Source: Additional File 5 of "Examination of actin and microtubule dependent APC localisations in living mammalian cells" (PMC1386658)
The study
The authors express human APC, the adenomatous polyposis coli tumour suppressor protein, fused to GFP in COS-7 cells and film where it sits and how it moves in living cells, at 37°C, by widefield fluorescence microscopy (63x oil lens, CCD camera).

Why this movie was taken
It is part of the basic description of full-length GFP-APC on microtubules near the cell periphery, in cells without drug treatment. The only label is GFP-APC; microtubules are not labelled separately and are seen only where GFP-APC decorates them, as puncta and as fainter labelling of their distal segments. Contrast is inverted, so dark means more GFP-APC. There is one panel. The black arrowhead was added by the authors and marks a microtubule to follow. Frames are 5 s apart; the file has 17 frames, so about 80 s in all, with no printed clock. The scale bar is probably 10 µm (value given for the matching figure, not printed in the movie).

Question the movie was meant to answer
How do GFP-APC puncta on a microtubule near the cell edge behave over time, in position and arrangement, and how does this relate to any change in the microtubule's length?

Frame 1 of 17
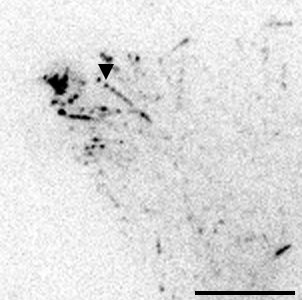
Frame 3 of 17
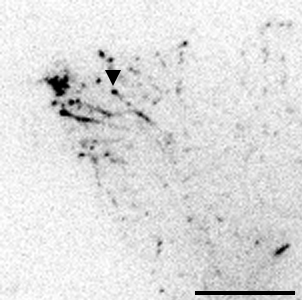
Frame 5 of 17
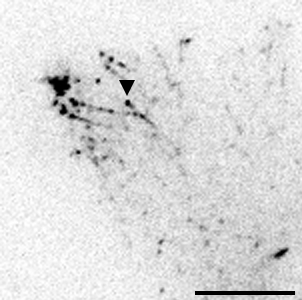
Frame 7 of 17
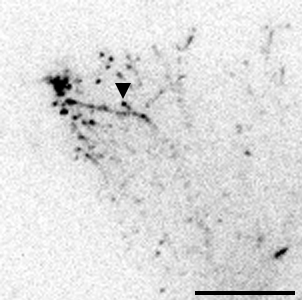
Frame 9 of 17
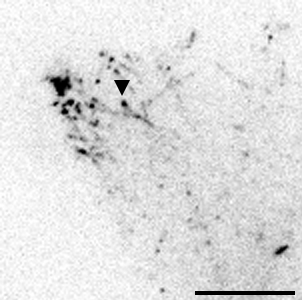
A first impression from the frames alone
APC sits at the end during shrinkage but its peak lags behind the end during growth. Seen: during shortening and pause the densest punctum is at the decorated end. During regrowth the end is only thinly labelled and the densest spot lies roughly 1-1.7 µm behind it in frames 11-15, moving outward too. At the slow final stage the dense stretch is again within about 1.3 µm of the end. Inference: peak position may report polymerisation state, either because APC moves outward more slowly than the fresh tip or because it binds aged lattice behind the EB1 zone.

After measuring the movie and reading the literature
APC beads spread out behind a growing end
On one microtubule, the APC protein sits as a single blob at the end while the filament shrinks or pauses, then strings out into beads as it regrows, with the brightest bead 1 to 2 micrometres behind the end; the authors already describe this gathering and spreading, and most other growing steps measured in their movies lack the lag.

GFP-APC decorates microtubule ends near the cell edge. The question is whether its densest point sits at the end in shrinkage but trails it in regrowth. The decisive test, a tubulin-defined tip with EB1, cannot be run here, because GFP-APC is the only label.

On the one marked microtubule the pattern is there. The densest point lies 0.30-0.45 µm inside the decorated end in frames 1-7 and 9, through shrinkage and pause, which is at the end within blur. In frames 11-15 it lies 1.1-1.9 µm behind a fainter end, and threshold changes hardly alter this. Arrowhead masking, drift and repeated frames do not explain it. Clipping of the blob in most shrink and pause frames prevents any comparison of APC amounts.

As a rule about growth it fails. Counting steps with a lag over 1 µm, the marked microtubule shows 5 of 7 growing, 1 of 5 near-still and 0 of 4 shrinking. Additional File 2 shows 0 of 6 growing steps with a lag and Additional File 3 shows 2 of 4. Speed and offset do not correlate. The half that repeats is the shrinking one: 0 of 11 steps in three movies carry a lag. Files 2 and 3 may show the same cell corner, and successive frames are not independent.

The likeliest cause, put at about 45% and untested, is that pre-formed clusters are gathered by a retreating end and outrun when it regrows. The dense bead does move outward, averaging about 4.7 against about 7 µm/min for the leading spot. Yet it is slower in only 3 of 5 intervals, the lag persists in frame 15 after the end has stopped, the bead moves slightly inward in frame 16, and in frame 17 a bead 1.58 µm back still ties the tip. So rejoining is not clearly seen. A chance arrangement of beads, filament sliding or a hidden true tip remain open.

The source paper already reports the core. Its text and this movie's legend describe puncta gathered at the tip in shrinkage, a string of beads in regrowth and partial re-coalescence on pausing; Figure 4 Q-T shows it. Figure 5 shows EB1 only in other, fixed cells. The nearest other paper opened, PMC11617872, finds purified APC-short on shrinking but not growing ends unless EB3 is added. What is left as new is a distance and two speeds from one microtubule.

A deciding test would image tubulin, EB1 and APC together at 1 s or faster over many rescues, asking whether offset follows time since rescue or growth speed.

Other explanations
(1) APC binds aged lattice behind the EB zone, about 10%: predicts an offset that rises with growth speed; no correlation found, but n is small and there is no EB1 label. (2) Dense bead left behind on a static lattice, about 5%: it moves outward, drift is small. (3) Whole-filament sliding plus growth, about 10%: spacing between beads and end changes, so not sliding alone; a part share is not excluded. (4) The visible end is not the true tip, or a second decorated filament overlaps, about 15%: one crosses the base in frames 5-9; cannot be tested without tubulin. (5) Chance bead arrangement, no phase rule, about 15%: supported by 2 of 10 growing steps elsewhere and 3 of 12 near-still steps with a lag. Arrowhead, drift and repeated frames are not supported as causes.

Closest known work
PMC1386658 (opened): same movie, same gathering and spreading in words; left as new only the offset and bead speeds on one microtubule. PMC11617872 (opened): nearest other paper; endogenously tagged APC often tracks growing and shrinking ends in LLC-PK1 cells, and purified APC-short binds lattice and accumulates on shrinking but not growing ends, recruited to ends with EB3; the passages read give no peak lag in cells. It cites Kita 2006 and Baumann 2022, which I could not open. PMC9859758 (abstract only): yeast Kar9 body persists on growing and shrinking ends; different protein. Xenopus APC-GFP is known here only as cited by the source (ref 6); two ids tried were not in the open collection.

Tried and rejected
General rule 'growth means lag': rejected, 7 of 17 growing steps in all, 2 of 10 outside this movie. Offset scaling with speed: no correlation. Catch-up in the pause: not clearly seen. Arrowhead, drift, repeated frames: rejected. Bead-mass conservation: not possible because the tip blob is clipped. S1 could not be measured; S4 was viewed only. A check frames 16-17 locked beyond the tip and were not used.

